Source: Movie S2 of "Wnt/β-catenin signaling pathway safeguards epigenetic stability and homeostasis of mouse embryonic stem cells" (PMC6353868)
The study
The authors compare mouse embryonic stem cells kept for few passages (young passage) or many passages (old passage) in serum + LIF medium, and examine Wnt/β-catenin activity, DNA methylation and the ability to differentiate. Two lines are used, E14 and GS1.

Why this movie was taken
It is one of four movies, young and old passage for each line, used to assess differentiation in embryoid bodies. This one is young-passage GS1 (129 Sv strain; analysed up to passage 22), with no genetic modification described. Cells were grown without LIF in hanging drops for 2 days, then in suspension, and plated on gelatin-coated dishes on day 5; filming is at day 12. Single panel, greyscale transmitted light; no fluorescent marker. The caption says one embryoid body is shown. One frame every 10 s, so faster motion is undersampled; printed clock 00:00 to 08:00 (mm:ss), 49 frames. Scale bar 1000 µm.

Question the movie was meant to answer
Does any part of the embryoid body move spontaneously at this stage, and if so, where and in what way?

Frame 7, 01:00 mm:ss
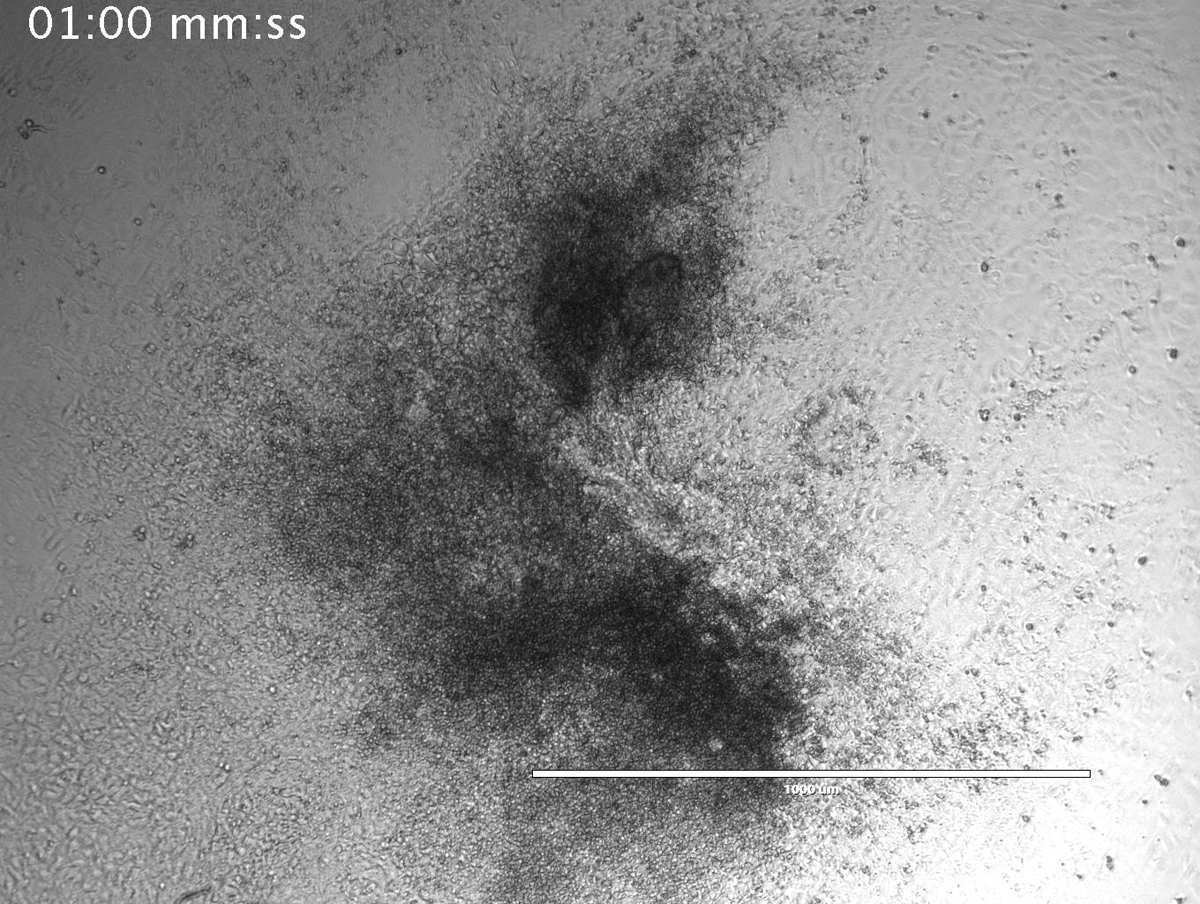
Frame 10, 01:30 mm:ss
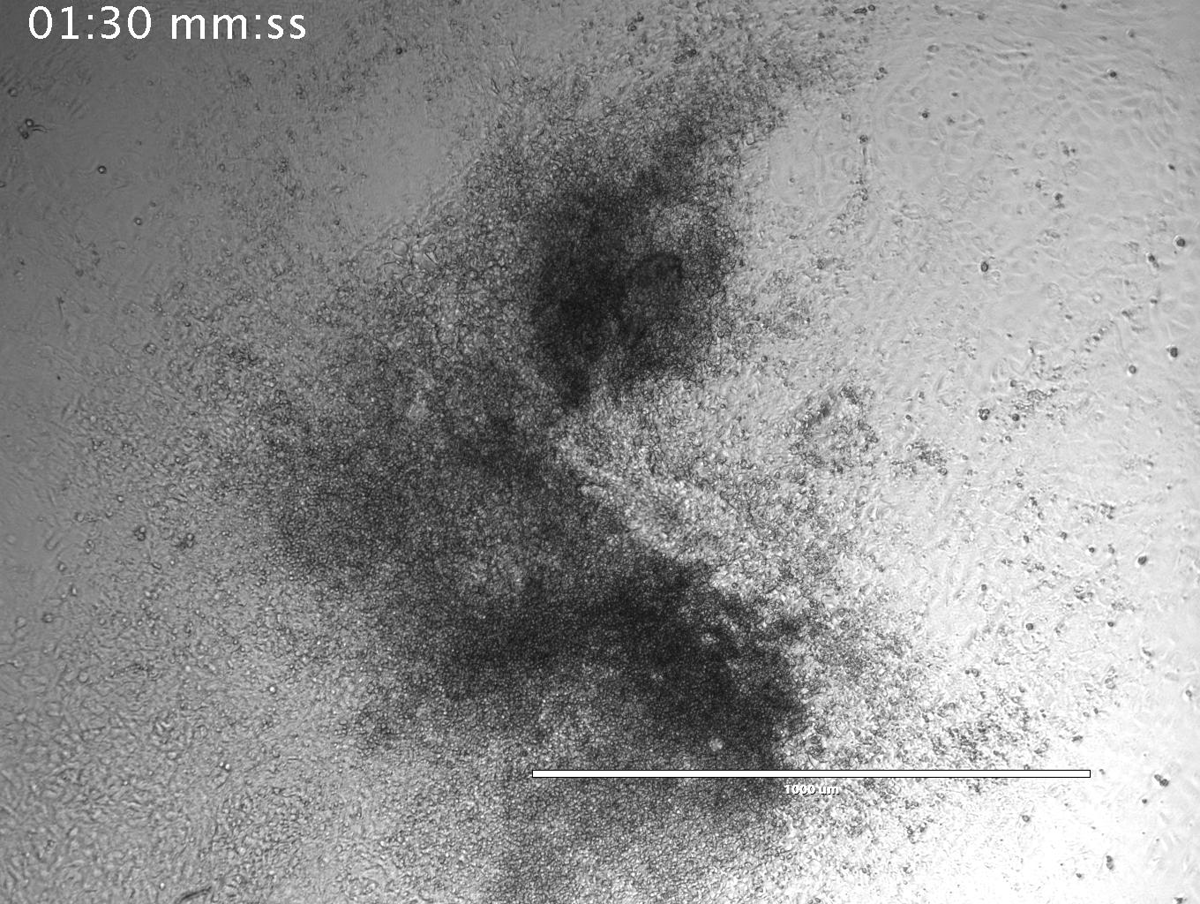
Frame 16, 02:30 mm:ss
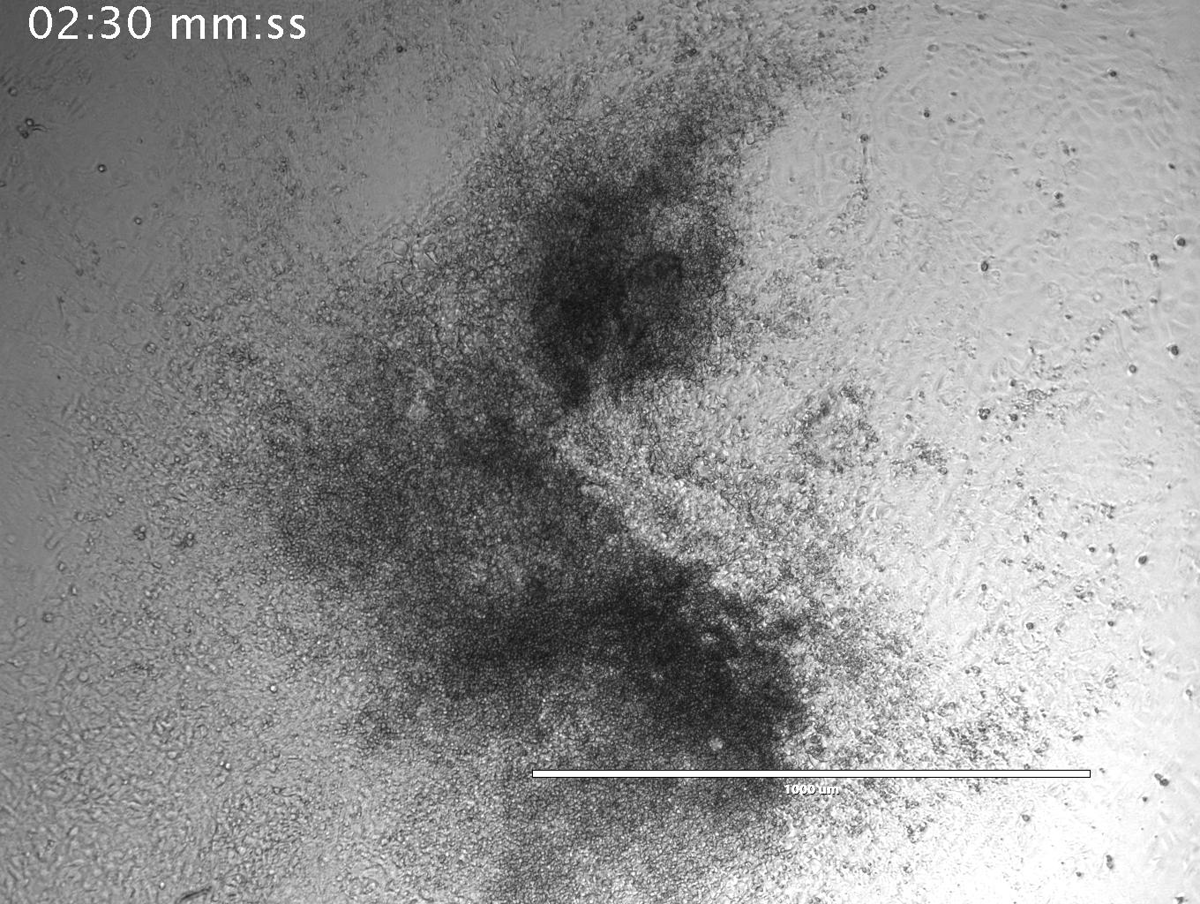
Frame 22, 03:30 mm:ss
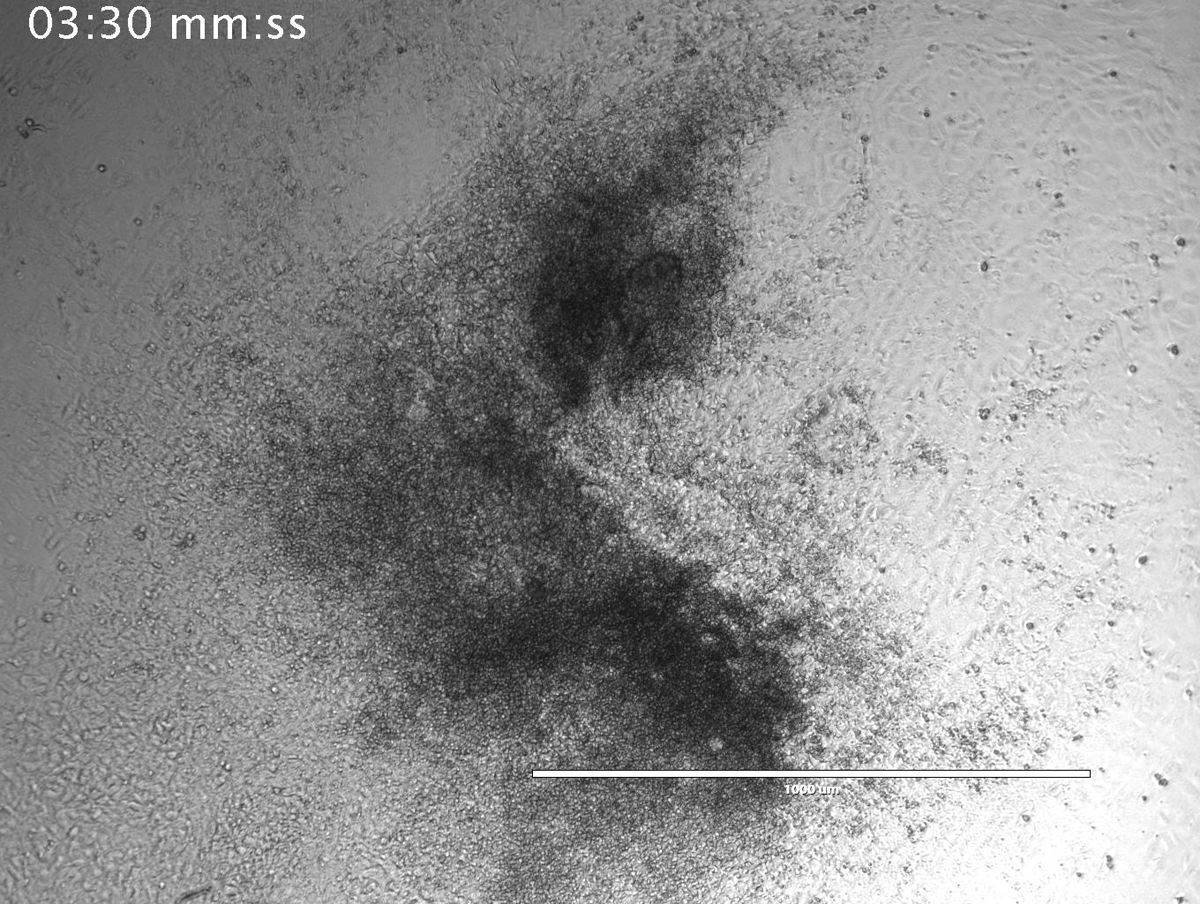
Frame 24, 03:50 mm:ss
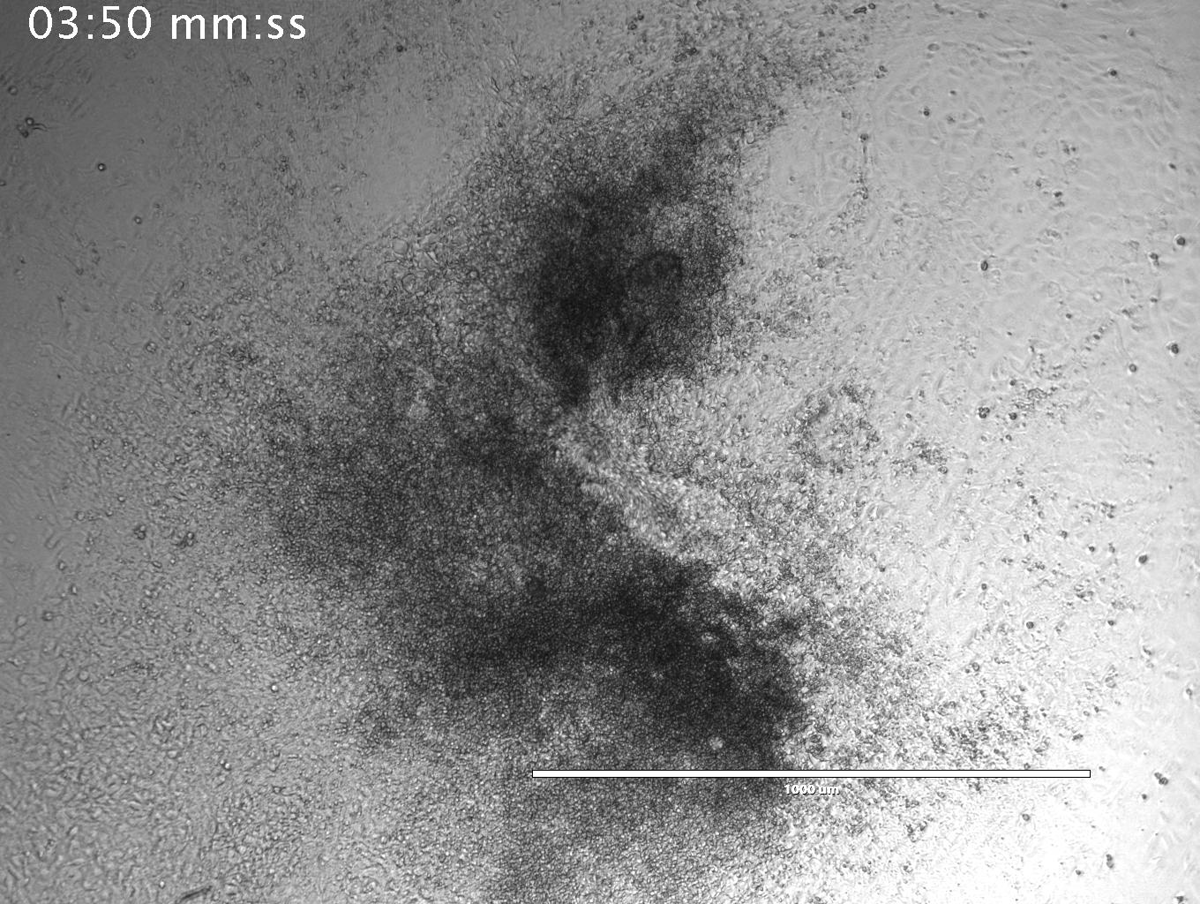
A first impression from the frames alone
A separate ring-shaped cluster moves only late in the strip's cycle. The cluster shifts by about 1-2 µm at 00:50, 01:30, 02:30, 04:00, 04:40 and 05:20, each time while the strip is relaxing or almost relaxed, with mostly still outgrowth between them. Six of six in one part of the cycle makes an independent rhythm unlikely. It could be a second contractile island driven after a delay through thin, hard-to-see coupled cells, including non-muscle cells. It could also be moved passively by the strip's recoil, although tissue in between looks still. It stayed still at 00:10, 03:10 and 05:40, at broadly similar stages, so transmission may be intermittent or its twitch brief.

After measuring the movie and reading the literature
A second small patch beats near the main strip
In one mouse embryoid body, a small ring of cells about 0.3 mm from the main beating strip contracts by itself, and all six clear contractions were caught while the strip was partly contracted, probably while it was relaxing, although the ring was still in two other snapshots at similar strip stages.

What could not be tested comes first: no cut, stain, calcium signal or fast film exists, and frames 10 s apart alias the beat. Split-half phase windows captured only 1 of 3 events each way. Cause and mechanism are therefore inference.

The observation itself holds. After stage drift is removed, the ring contracts strongly in 6 of 49 frames, exactly those the first reader listed (6, 10, 16, 25, 29, 33), by 0.46-0.82 px of mean inward displacement, against an SD of 0.034 px when the strip is quiet. Block matching on raw images agrees, with shortening up to about 2.6 µm. Three more frames are weakly positive (2, 8, 27).

The ring pulls rather than being pulled. In 6 of 6 strong frames, displacements converge on it, and outgrowth on its side of a null point moves toward it, not toward the strip. So the tissue between is not still, but its motion supports a second contractile island and rules against recoil. That it is cardiac muscle is likely, not shown.

Its timing is related to the strip, less certainly. All six strong events fall among the 26 strip-active frames (P 0.016) and cluster within them (P 0.0002). My after-the-fact windows gave about 2e-5, but a test that shifts one series in time gives P 0.02, its floor, and clustering against all frames gives P 0.046. The events lie on the strip's relaxing side if twitches rise fast and fall slowly, as the frame counts suggest. Weak frame 8, near peak shortening, argues against a fixed delay.

At similar strip stages the ring is absent in 2 clear frames, 20 and 35; 41 and 19 may precede its onset. Failure of conduction would explain this, and so would variable delay. An independent rhythm keeps about one chance in five. Slow, sometimes failing conduction from strip to ring is the best single account, at 0.55.

The other beating embryoid body, S1, has foci active in different frames (2 shared, 9 unshared for one pair), and both old-passage movies lack any focus. Separate foci thus occur in both beating movies; a follower is seen in one.

The text passages, Fig. 2, Fig. S2 and movie legends do not mention the ring. The nearest paper opened, PMC3123623, already shows delayed, unstable coupling of heart cells through fibroblasts. What remains is one natural example with an unproven bridge.

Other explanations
1. Passive pull or recoil: 0.02. Against: both ring axes shorten, and tissue between moves toward the ring; at peak strip shortening the ring's inward index is slightly negative.

2. Drift, focus or registration artefact: below 0.01 for the six strong frames. Against: convergent local field, raw block matching with an empty-patch reference. Weak frames 2 and 27 are less secure, and frame 2 follows a large stage correction.

3. Independent rhythm that happens to align: 0.2. For: only six events, one shift-test P of 0.02, windows do not transfer between halves, foci in Movie S1 fire apart. Against: 0 of 6 strong events in 23 strip-quiet frames (P 0.016) and clustering among active frames.

4. Coupling by stretch: 0.12. For: the strip drags the line toward it by 0.2-0.4 px near the ring at peak. Not testable: the peak of the same beat is never filmed with a ring twitch.

5. Ring always follows but with variable delay, so frames 20 and 35 are not failures: 0.2. For: snapshots cannot tell; weak frame 8 occurs near peak shortening. Against: no strong ring contraction outside the window (0 of 39 frames).
(Rivals 4 and 5 are ways of being coupled and overlap.)

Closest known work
Nearest opened: PMC3123623 (passages). Two cardiomyocytes joined by fibroblasts synchronise with an added delay of milliseconds and sometimes lose and regain synchrony. Same: two beating units, delayed and unstable coupling. Differs: patterned single cells recorded electrically. Left as new: only a spontaneous instance in an unmanipulated embryoid body, without proof of the bridge.

PMC10538996 (review passages): cites synchrony at 150 µm or more through non-muscle cells and activation across fibroblast inserts up to 300 µm. Same distance scale; engineered or primary cultures.

PMC4710702 (passages): regional calcium synchrony and its loss in human iPS cardiomyocyte clusters; no satellite follower in the passages read.

PMC5339708 (passages): human monolayers on electrode arrays; no propagation failure in the passages read.

Listing only: PMC8178324, PMC4736407. Recalled, not found by search and not read: Igelmund et al. 1999 on propagation failures in ESC-derived cardiomyocyte cultures, possibly a nearer precedent.

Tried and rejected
A check failed on an unsupported argument; a check returned nothing and was replaced by checks. A constant strip period did not beat shuffled data overall or in five sub-ranges, so no delay in seconds or dropped-beat ratio is claimed. Region medians of rigid shift cancelled opposite sides and were replaced by a convergence index. Split-half phase windows captured 1 of 3 events each way, so a narrow fixed phase is not claimed. 'Runs of dropped beats' and 'the strip beats in cycles where the ring is silent', stated in my first draft, are withdrawn: 10 s snapshots cannot show them. Some foci in Movie S1 (dark core) gave noisy signals and are not used.

